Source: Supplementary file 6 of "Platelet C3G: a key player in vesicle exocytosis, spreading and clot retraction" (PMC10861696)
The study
The authors use mice whose platelets either overexpress or lack C3G, a protein that activates the small GTPase Rap1, and compare them with control mice. They test what C3G does in platelet granule secretion, spreading and clot retraction.

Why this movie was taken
It appears to belong to the live spreading assay, in which purified mouse platelets are seeded on ibiTreat-coated slide wells at 37 °C and 5% CO2 and filmed to follow their shape. The imaging is differential interference contrast (DIC), label-free and greyscale, so there is no fluorescent marker. Single panel. The printed clock runs from 0 to 555 sec over 112 frames, about 5 s per frame; the methods instead state 10 s intervals for 5 min. No scale bar is visible. The paper compares control (C3G-wt) and platelet-specific C3G knockout (C3G-KO) platelets in this assay; the file carries no genotype label, so which one is shown is unsure. No agonist is stated for this assay.

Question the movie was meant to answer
How do the shape and area of a platelet change over time on this surface, and does this depend on C3G?

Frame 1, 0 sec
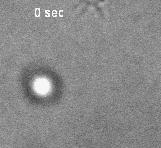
A single mouse platelet sits here compact and apparently unspread, before any visible shape change. It is an anucleate cell fragment, normally kept discoid at rest by a marginal microtubule coil and a spectrin-actin skeleton, with alpha and dense granules inside and spare membrane in its open canalicular system. In other work, contact with an adhesive surface triggers calcium and kinase signalling. Rap1-GTP then helps talin and kindlin switch integrin αIIbβ3 to its high-affinity state, while actin remodelling pushes out filopodia and then lamellipodia, and secreted ADP and granule proteins reinforce the response. C3G is one of the exchange factors that load Rap1 with GTP, alongside the abundant CalDAG-GEFI, so the assay asks whether losing C3G alters how far and how fast the platelet spreads. The genotype here is unknown.

At 0 sec the cell has a smooth, nearly circular outline with no resolvable filopodia or thin lamella, and its strong central contrast fits a thick, rounded body. The broad surrounding halo is probably defocus, so the platelet may still lie slightly above the plastic or be only loosely attached; it should not be read as a spread lamella. One frame cannot tell a resting disc seen face-on from an already activated, rounded cell.

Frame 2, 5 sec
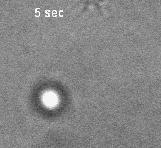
The platelet is still free, not anchored: within 5 s it has moved by a little under one diameter of its compact body, while a spiky object at the field's edge has stayed nearly in place, so this is not simply a stage shift. Active crawling is an unlikely cause, because adherent platelets in other work migrate only micrometres per minute. A body of 1–2 µm in warm medium can diffuse about this far in 5 s, so Brownian motion, perhaps with some slow flow or settling, is probably enough.

The object at the edge is probably another platelet, already adherent and bearing several radiating filopodia. Its spikes are sharp while the free cell is blurred, so the focal plane probably lies near the plastic and the free cell above it.

The free cell keeps its smooth, round outline and shows no filopodia or lamella, so spreading has not begun. The surrounding halo is perhaps slightly tighter, which could mean a small change in height, but not growth or shrinkage. Firm integrin bonds to the surface are therefore probably not yet in place, and this interval cannot reveal any effect of C3G on spreading.

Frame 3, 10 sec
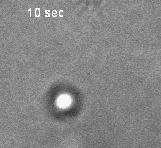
The platelet is still drifting unanchored: it has moved another three-quarters or so of its body diameter in 5 s, again too fast for crawling and compatible with Brownian motion, perhaps with weak flow. If any integrin or other receptor bonds have formed, they are not yet holding it in place.

Its bright body now looks about 10% narrower and slightly oval, and the surrounding halo has tightened as well. Because body and halo shrink together, the cell has probably come closer to the focal plane, perhaps by settling, and a freely tumbling disc that tilts would also look oval. True contraction or activation-driven rounding is possible but less likely. The feature at the field's edge has faded too, so a small focus shift cannot be excluded. No filopodia or lamella are visible, so spreading has not visibly begun, and this apparent size change should not be counted as a change in spread area.

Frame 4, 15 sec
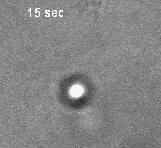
The platelet is still not anchored. It has moved about one body diameter in 5 s, at least as far as in the previous interval, so no adhesive bonds are yet strong enough to stop it. Brownian motion with some weak flow remains the likeliest cause.

Its bright body looks a further 5–10% or so smaller and the halo is slightly tighter, continuing the earlier trend. That fits a cell gradually settling toward the focal plane better than true contraction, although a focus drift would look the same. The mild oval has kept roughly the same orientation. A freely tumbling disc of this size should reorient within seconds, so the earlier tumbling explanation is slightly weakened; the directional contrast of DIC could also produce a constant elongation.

The margin remains smooth, with no resolvable filopodia or lamella. Spreading has not visibly begun, so this interval says nothing yet about C3G.

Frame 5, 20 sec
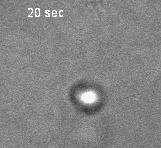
The platelet is still not anchored: it has drifted nearly another body diameter in 5 s, so any receptor contacts with the plastic are too weak or brief to hold it. Diffusion, perhaps with weak flow, remains the likeliest cause.

The cell's profile has changed more than before. Its bright body is longer and more oval, tapering at one end, and sits off-centre inside a thinner, sharper dark ring, with a grey zone between them on the tapered side. A disc tilting as it nears the focal plane would probably give this asymmetry, so tumbling regains support over the fixed DIC elongation I suggested at 15 sec. The grey zone could instead be an early protrusion or thin cell edge, but the ring is no wider overall and the cell is still moving, so I would not call it a lamella. No filopodia are resolvable, and true spreading has not been shown.

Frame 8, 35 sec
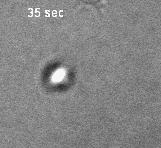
The platelet is still unanchored and is now clearly turning as it drifts, so it probably has no bond firm enough to fix its position or orientation. Its successive 5 s steps were about 0.6, 1.2 and 0.9 body lengths. A faint, out-of-focus object nearby seemed to move a different way, which favours Brownian motion over a shared flow.

The long axis has swung by perhaps 30–45°, and the cell now appears as a clean oval about 1.5 times longer than wide. A discoid platelet tilting toward edge-on would look like this. A fixed DIC elongation, which I suggested at 15 sec, should not rotate, so that idea now looks wrong.

A blunt lobe at one end at 25 sec and an angular corner at 30 sec did not persist. A brief protrusion is possible, but changing views of a tumbling, slightly irregular cell explain them more simply. There is no lasting filopodium or lamella, so spreading is still not evident.

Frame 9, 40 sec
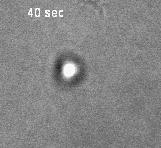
The platelet is still free and tumbling: it has moved about 0.8 of its present body width in 5 s, so it has no firm anchor to the plastic. In the same step its bright body has gone from a 1.5:1 oval to almost round, and the surrounding ring has become more even and diffuse. Such a quick reversal fits a change of viewing angle, perhaps with a small change in height.

The long axis shortened by about 15% while the short axis widened by a similar amount, so the projected bright area barely changed. A thin disc turning from edge-on to fully face-on should instead widen strongly while keeping its long diameter. A thick or somewhat irregular cell seen from a new angle would fit better, though defocus makes the bright spot an unreliable outline. Activation-driven rounding is possible, and would have to persist to be convincing. With no lasting filopodium or lamella, spreading has not visibly begun.

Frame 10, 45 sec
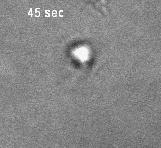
The platelet is still unanchored, and has just made its largest step of the last few intervals, about 1.3 body widths in 5 s. Any contacts with the plastic are therefore not holding it, and diffusion, perhaps with weak flow, still explains the movement.

Its profile has turned from nearly round to a blunt triangle with two distinct corners, at roughly similar bright area. The dark ring is tighter and is interrupted beyond one corner. The possible activation-driven rounding at 40 sec did not persist, so that reading is weakened. A tumbling cell that is already irregular, seen from a new angle and nearer focus, would look like this. The corners and the gap in the ring could also mark short, blurred protrusions, perhaps early actin-driven shape change, which can precede firm adhesion in other work. Corners that lasted and kept their arrangement as the cell turned would favour this. No lamella is resolvable, and spreading has not visibly begun.

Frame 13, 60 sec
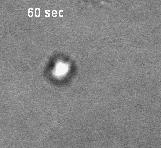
The platelet is still unanchored and turning. Its 5 s steps were about 1, 1 and 0.5 body lengths, and the last partly reversed the drift. That reversal fits Brownian motion better than steady flow or directed crawling. The shorter step could hint at a brief tether, but one small step is expected by chance.

The corners seen at 45 sec did not keep their arrangement, which weakens the idea that they were lasting protrusions. Instead, at 50 and 55 sec the cell looks like an oval with a dimmer, smaller lobe at one end, and the lobe turned with the body by roughly 25–30°. This suggests a real asymmetry in the cell, perhaps an uneven disc or a blunt, actin-driven bulge. By 60 sec the profile is compact and angular, with only a slight extension on that side, so the lobe may have been foreshortened by tumbling or drawn back in. The surrounding dark ring is again nearly complete. No filopodium or lamella is resolvable, so spreading has not visibly begun.

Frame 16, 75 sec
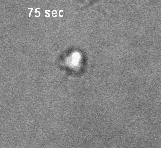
The platelet has probably settled close to the surface and may be making brief contacts, but it is not yet firmly anchored. Its 5 s steps were about 0.6, 0.1 and 0.5 body lengths. The near-pause at 65–70 sec fits a short-lived tether or stronger drag near the plastic, although one small step can still occur by chance, and the cell then moved on.

The surrounding ring is thinner and tighter, and structure is now visible within the cell, as expected if it has come nearer the focal plane. At 65 sec it had a dimmer area beside two bright spots, at 70 sec a triangular bright rim around a dim centre, and at 75 sec a bright elongated ridge with a dimmer flank. The rim could be a disc's thick edge seen more face-on, and the ridge the same cell tilted again, but active reshaping by actin is also possible. The dim flank may be a thin edge or blunt bulge; since the pattern changes every 5 s, I would not call it a lamella. No filopodium is clearly resolved, so spreading is still unproven.

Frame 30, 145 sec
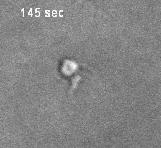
The platelet has now extended processes and appears to have begun activation-driven shape change. At 80 sec a small lobe stood off one side, by 85 sec there were two, and by 95–100 sec two thin processes projected from that side. These are probably filopodia, built by bundled actin, or blunt bulges. Adherent vesicles or debris are less likely because the structures stay with the cell.

The pair then moved clockwise around the body by about 150–160° by 145 sec while keeping roughly the same spacing, so the same two processes are probably turning with the cell; separate retraction and regrowth would be unlikely to preserve that angle. The body slowed as soon as the lobes appeared, from about one body width per 5 s to half by 80–90 sec and a quarter or less by 125–145 sec. Brief filopodial contacts acting as a weak, pivoting tether would fit, as would extra drag near the plastic. In human platelets on fibrinogen or collagen IV, filopodia likewise appear while the cell is still moving and tap the surface, slowing it before it is immobilised (PMC7281675).

The faint fan at 120 sec could be overlapping processes or thin membrane. By 145 sec one process is stubby, with an apparent gap from the compact body that may be a thin, unresolved neck, and the other is a fine strand on the adjacent flank. The lobes at 50–75 sec may have been early protrusions. The body has not widened into a lamella, so full spreading is not shown.

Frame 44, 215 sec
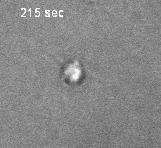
The platelet is now probably held at the surface. From 145 to 205 sec its body stayed within about a quarter of a diameter of one place, and its oval axis kept nearly the same orientation from 155 to 190 sec, whereas earlier it drifted and turned every few seconds. Bonds that resist both movement and rotation would fit, probably integrin-mediated, although other receptors or nonspecific sticking to the plastic could do the same.

The stubby process and the finer strand on the adjacent flank both kept their directions through most of this time, fading and sharpening from frame to frame. They therefore mostly persisted, with focus or small tilts explaining the flicker. Processes fixed in direction beside a body that no longer turns would fit filopodia attached to the plastic, though the contacts are not resolved. The stub shortened to a small spot by 205 sec and was then gone; it was probably retracted or drawn under the cell, but leaving the focal plane would look similar.

By 210–215 sec the body has shifted about a quarter diameter, a short stub and a fine new strand point away from the old processes, and a dim flank lies beside a bright ridge. This could be new protrusion and early flattening, or a pivot about a changed contact. The outline has not clearly widened, so lamellar spreading is still not shown.

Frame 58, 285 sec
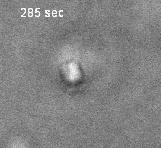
The platelet remains held at one spot and has put out processes in several directions, but it is not spreading. From 215 to 285 sec its body stayed within about a quarter of a diameter, while blurred objects, probably other platelets floating above it, drifted into view. Lasting adhesion fits this best, so the changed contact considered at 215 sec did not release the cell.

At 220 sec the cell was star-shaped, with short processes on at least four sides and a fine straight strand about a body length long. These are probably filopodia built from bundled actin, and their appearance on several sides of a stationary body is hard to explain by tumbling. One blunt process stayed prominent to 235 sec and was lost by 240 sec, when the body was compact and mottled. A faint process or membrane edge persisted on one flank from 240 to 255 sec, and short spikes reappeared at 265–270 sec. Filopodia shrinking and growing through actin turnover would fit, but the cell rocking or a focus shift could hide them as well.

The body was nearly round at 275 sec and oval by 285 sec, with no sustained widening, so the early flattening suggested at 215 sec did not progress. The pale area now beside it is probably the floating objects, not a lamella.

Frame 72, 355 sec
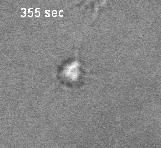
The platelet stays held at one place and carries thin processes on several sides, so it looks activated but has not progressed to lamellar spreading. The body shifted by roughly 0.4 diameters around 330 sec and then returned, while nearby floating objects, probably other cells, drifted several body widths between 295 and 310 sec. That contrast supports a durable tether that still allows rocking.

At 295–305 sec a thin, straight process projected from one side, in the same direction as the fine strand of 220 sec. A second was clear by 305–315 sec, short lobes flanked the body at 320 sec, and by 330 sec several processes radiated in different directions. These are probably filopodia built from bundled actin.

By 345 sec the body was compact, but faint processes still lay along the earlier directions, and from 350 sec a fine strand extended from one corner, where the body was triangular by 355 sec. The filopodia were therefore probably thinned or partly out of focus rather than all retracted. Their constant directions fit processes anchored to the plastic, although their tips are not resolved. The pale area seen at 285 sec is gone, so it was not a lamella.

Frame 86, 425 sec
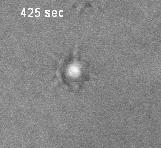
The platelet has strengthened one long process into a persistent feature while its body stays held, the clearest sign so far of activation-driven shape change. Along the line of the faint strand seen at 355 sec, a thin trace remained at 365–375 sec. At 385 sec it became a distinct process, and by 395–400 sec it was about 1.5 body lengths long and tapered toward its tip. It is probably a filopodium supported by bundled actin, although a thin membrane tether could look similar. Because a trace preceded it, the sudden brightening is probably thickening or tilting into focus as much as growth from the tip.

The process held nearly the same direction through 415 sec while the body moved by only about 0.2 diameters, so the cell resists turning; the tip may also be attached. Shorter spikes ringed the rest of the body throughout, several keeping their directions from 365 to 425 sec, so the cell bears a stable set of filopodia rather than a single one.

By 425 sec the long process is fainter and the body round and smooth, but its trace still reaches about as far, so tilting or loss of focus explains this better than retraction. The body has not widened into a lamella, so the cell remains at a filopodial stage.

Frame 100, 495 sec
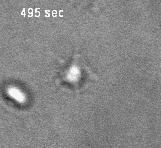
The held platelet keeps its long process and a ring of short ones, while its body has moved only about a quarter of a diameter. The long process stays along the same line, faint in some frames and clear again at 490 sec, and the short spikes recur at the same places around the body as before. These are probably a stable set of filopodia, some perhaps attached, flickering with focus and actin turnover. From 450 to 485 sec a grey shoulder lies on the side facing a newly arrived cell, and the body is broader and dimmer at 470–480 sec. This could be thin membrane between filopodia, but it has reversed by 490 sec, so no widening lamella is established.

The newcomer is a useful contrast: it drifts freely and flips within single 5 s steps, from a narrow rod at 460 sec to a disc with a darker centre at 465–470 sec, a rod at 475–480 sec, a disc at 485 sec and a rod again at 495 sec. It is probably a resting discoid platelet. A red cell would also show a dimple, but one of 6 µm should turn and drift much less in 5 s by diffusion, although flow could add to this. Its tumbling produces no spikes, so viewing angle alone poorly explains the held cell's processes. If both are platelets, the held cell's smaller, thicker body also fits disc-to-sphere rounding, one step short of spreading.

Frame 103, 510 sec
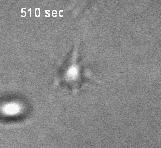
The held platelet shows its long process clearly again while several short ones persist around it, so it remains activated and filopodial rather than spreading. Its body shifted by less than about 0.2 diameters. The process was faint at 495–500 sec, a blurred streak at 505 sec and, by 510 sec, a straight, tapered process at least one body length long, probably supported by bundled actin. It lies along the line it has held since before this interval, within a few degrees, so it is probably the same filopodium thickening or returning to focus rather than a new one growing out in 5 s.

A thin streak on one flank was already visible at 500–505 sec, and small spots on the other sides could be tips or contacts of short filopodia. A dark border slants from near the long process's tip to the body's flank. It could edge a thin membrane web, but DIC shading could do the same, and the body has not widened.

The neighbouring cell still drifts by up to about a body length per step and turns, staying smooth, which again suggests the tethered cell's processes are not simply a viewing effect.

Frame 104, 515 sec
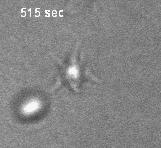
The held platelet shows processes on at least four sides at once, so it looks firmly activated but still filopodial. Its body has barely moved in 5 s. The small spots on two flanks at 510 sec are now seen as outward streaks, one about a body length long, and a short lobe lies opposite the long process. These are probably actin-bundled filopodia whose tips may hold the cell from several directions, which would explain its stability. Both flanks already carried faint processes along these lines in the preceding 15 s, so a small focus change revealing existing filopodia is likelier than sudden growth. Their bases are not resolved.

The long process is fainter, with a slight bend and a trace reaching farther out, so it may be flexing or partly leaving focus rather than retracting. The dark border beside it has largely gone, which weakens the membrane-web idea, and the body has not widened into a lamella.

The smooth neighbour drifted about one body length closer and turned by roughly 30°. One streak points toward it, but contact is not shown.

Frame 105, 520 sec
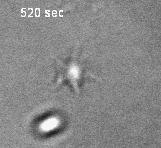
The held platelet stays fixed and still looks filopodial, but a different process is now most visible. Its body has moved by only about 0.1 diameters. The short lobe opposite the long process now appears as a continuous, tapered strand about one body length long, joined to the body at its base. That supports a filopodium rather than a separate particle. The long process is fainter than at 515 sec but still lies along its former line, and both flank processes remain, one looking more like a spot.

The whole set therefore persists while its members trade prominence. The cell rocking on its tether could bring one side into focus as the opposite side leaves it. The neighbour has become sharper while the held body has softened, so a small focus shift may also contribute. Actin-driven growth could have lengthened the new strand. The body has not widened into a lamella.

The smooth neighbour drifted about 1.2 body lengths past the held cell with little rotation, so the streak that pointed toward it at 515 sec did not capture it.

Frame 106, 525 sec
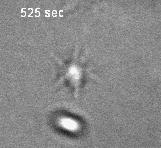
The held platelet keeps a set of processes around a nearly fixed body, so it is still anchored and filopodial. The long process remains along its former line, slightly clearer than at 520 sec, and the strand opposite it persists and reaches slightly farther out. With both sides visible together, simple rocking is less convincing, and a small focus change may explain more of the flicker.

The strand has straightened near its base, but its tip lies in nearly the same direction from the body, within about 10°, so it could be flexing with its tip loosely held; attachment is not shown. One flank spot is again a streak running toward the body, and another faint streak lies on the far side. The body is more angular, with a dim, cone-shaped base leading into the strand. That could be cytoplasm or membrane drawn into the process, but it is not a widening lamella.

The smooth neighbour drifted nearly one body length and turned by roughly 50°, still uncaptured.

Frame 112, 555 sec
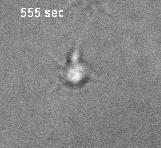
The held platelet ends the movie anchored and filopodial, with a modest late widening that is not convincing spreading. It stayed star-shaped through 530–540 sec with little net movement. From about 545 sec its body became dimmer, mottled and roughly a quarter wider than just before, and stayed so through 555 sec. A thinning, actin-driven spread would fit, but it was about as wide and nearly as dim at 470–480 sec and then reversed, and a focus shift could also soften and widen it. No lamella is visible.

The strand opposite the long process faded, leaving a cone at 545 sec and a smooth rounded margin by 555 sec, so it was probably retracted or absorbed into the body, unless it left focus. The flank processes are fainter in single frames but remain along their earlier lines. Along the long process, a bright spot at 550 sec became a thick lobe joined to the body at 555 sec, perhaps cytoplasm or membrane entering its base.

The smooth neighbour kept turning and had drifted away uncaptured by 545 sec. By 555 sec, adhesion and filopodia are well supported, but spreading is not; one cell of unknown genotype cannot show C3G's effect.

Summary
An activated platelet anchors through integrins, remodels its actin into filopodia, and then usually fills the gaps with lamellipodia; C3G is one activator of the Rap1 that supports integrin activation. Those molecular steps are known from other work and are not visible here.

From 0 to about 75 sec the platelet drifted and tumbled, mostly 0.5–1.3 body lengths per 5 s, with a smooth or blunt outline, so it was not firmly attached. At 80–100 sec lobes and then two thin processes appeared, and drift slowed at once; the pair turned with the body by about 150–160° until 145 sec, suggesting activation and a weak tether. From about 145 sec to the end the body was held near one place. At 220 sec it was briefly star-shaped, and from about 295 sec it bore probable filopodia whose directions hardly changed. One of these strengthened at 385 sec, reached about 1.5 body lengths, and stayed on the same line to 555 sec. Much of the flicker is therefore probably focus or small tilts rather than repeated retraction and regrowth. From 545 sec the body looked wider and dimmer, and by 555 sec a thick lobe joined it along the long process, but no lamella was resolved.

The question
The movie answers the shape question partly. The platelet went from a smooth, drifting body (0, 35 sec) to a cell with processes (80–145 sec), then an anchored, persistently filopodial cell (295–555 sec). It did not visibly reach the lamellar stage in over 400 sec of holding.

Area is answered mainly by absence. The apparent shrinkage between 0 and 75 sec is probably the cell approaching focus. The late widening of about a quarter matches one at 470–480 sec that reversed, and leaves the bright body no larger than at 0 sec. There is no sustained spread area to report.

A companion movie of similar format, supplementary file 5, shows what this assay can resolve: its cell has a broad, thin skirt around a central body by about 145–205 sec, roughly three body widths across. The missing lamella here is therefore probably real. Neither file carries a genotype label. In human platelets on fibrinogen, only about 55% pass from filopodia to lamellipodia (PMC7281675), so one filopodial cell beside one spread cell cannot establish dependence on C3G. A C3G-null cell stalled before lamellipodia is one guess; ordinary variation is another.

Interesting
First, processes probably appeared before firm anchorage: lobes and thin processes were visible by 80–100 sec, while the body was held only from about 145 sec. This matches human platelets, which extend filopodia within seconds of nearing the surface while still moving and adhere stably about a minute later (PMC7281675). Confidence is moderate. Surface-reflection or TIRF imaging with an actin reporter, with and without αIIbβ3 blockade, would test whether filopodia capture the surface.

Second, the filopodia kept fixed directions for minutes, as if tips or shafts were attached, yet no lamella filled between them. The stall may lie in the filopodium-to-lamellipodium step rather than in adhesion. Confidence is moderate for the persistence and low for the cause. Adding manganese or thrombin, which restore spreading of human platelets on fibrinogen (PMC7281675), to both genotypes would test this.

Third, a smooth, tumbling neighbour passed within a few body widths, uncaptured, from 450 to 540 sec. Its fast flipping fits a resting platelet better than a red cell. Signals released locally by the held cell may be too weak to activate it. A spiky object at the field's edge is probably a second adherent, filopodial platelet. Confidence is low. CD41 labelling, calcium imaging and added ADP would help.

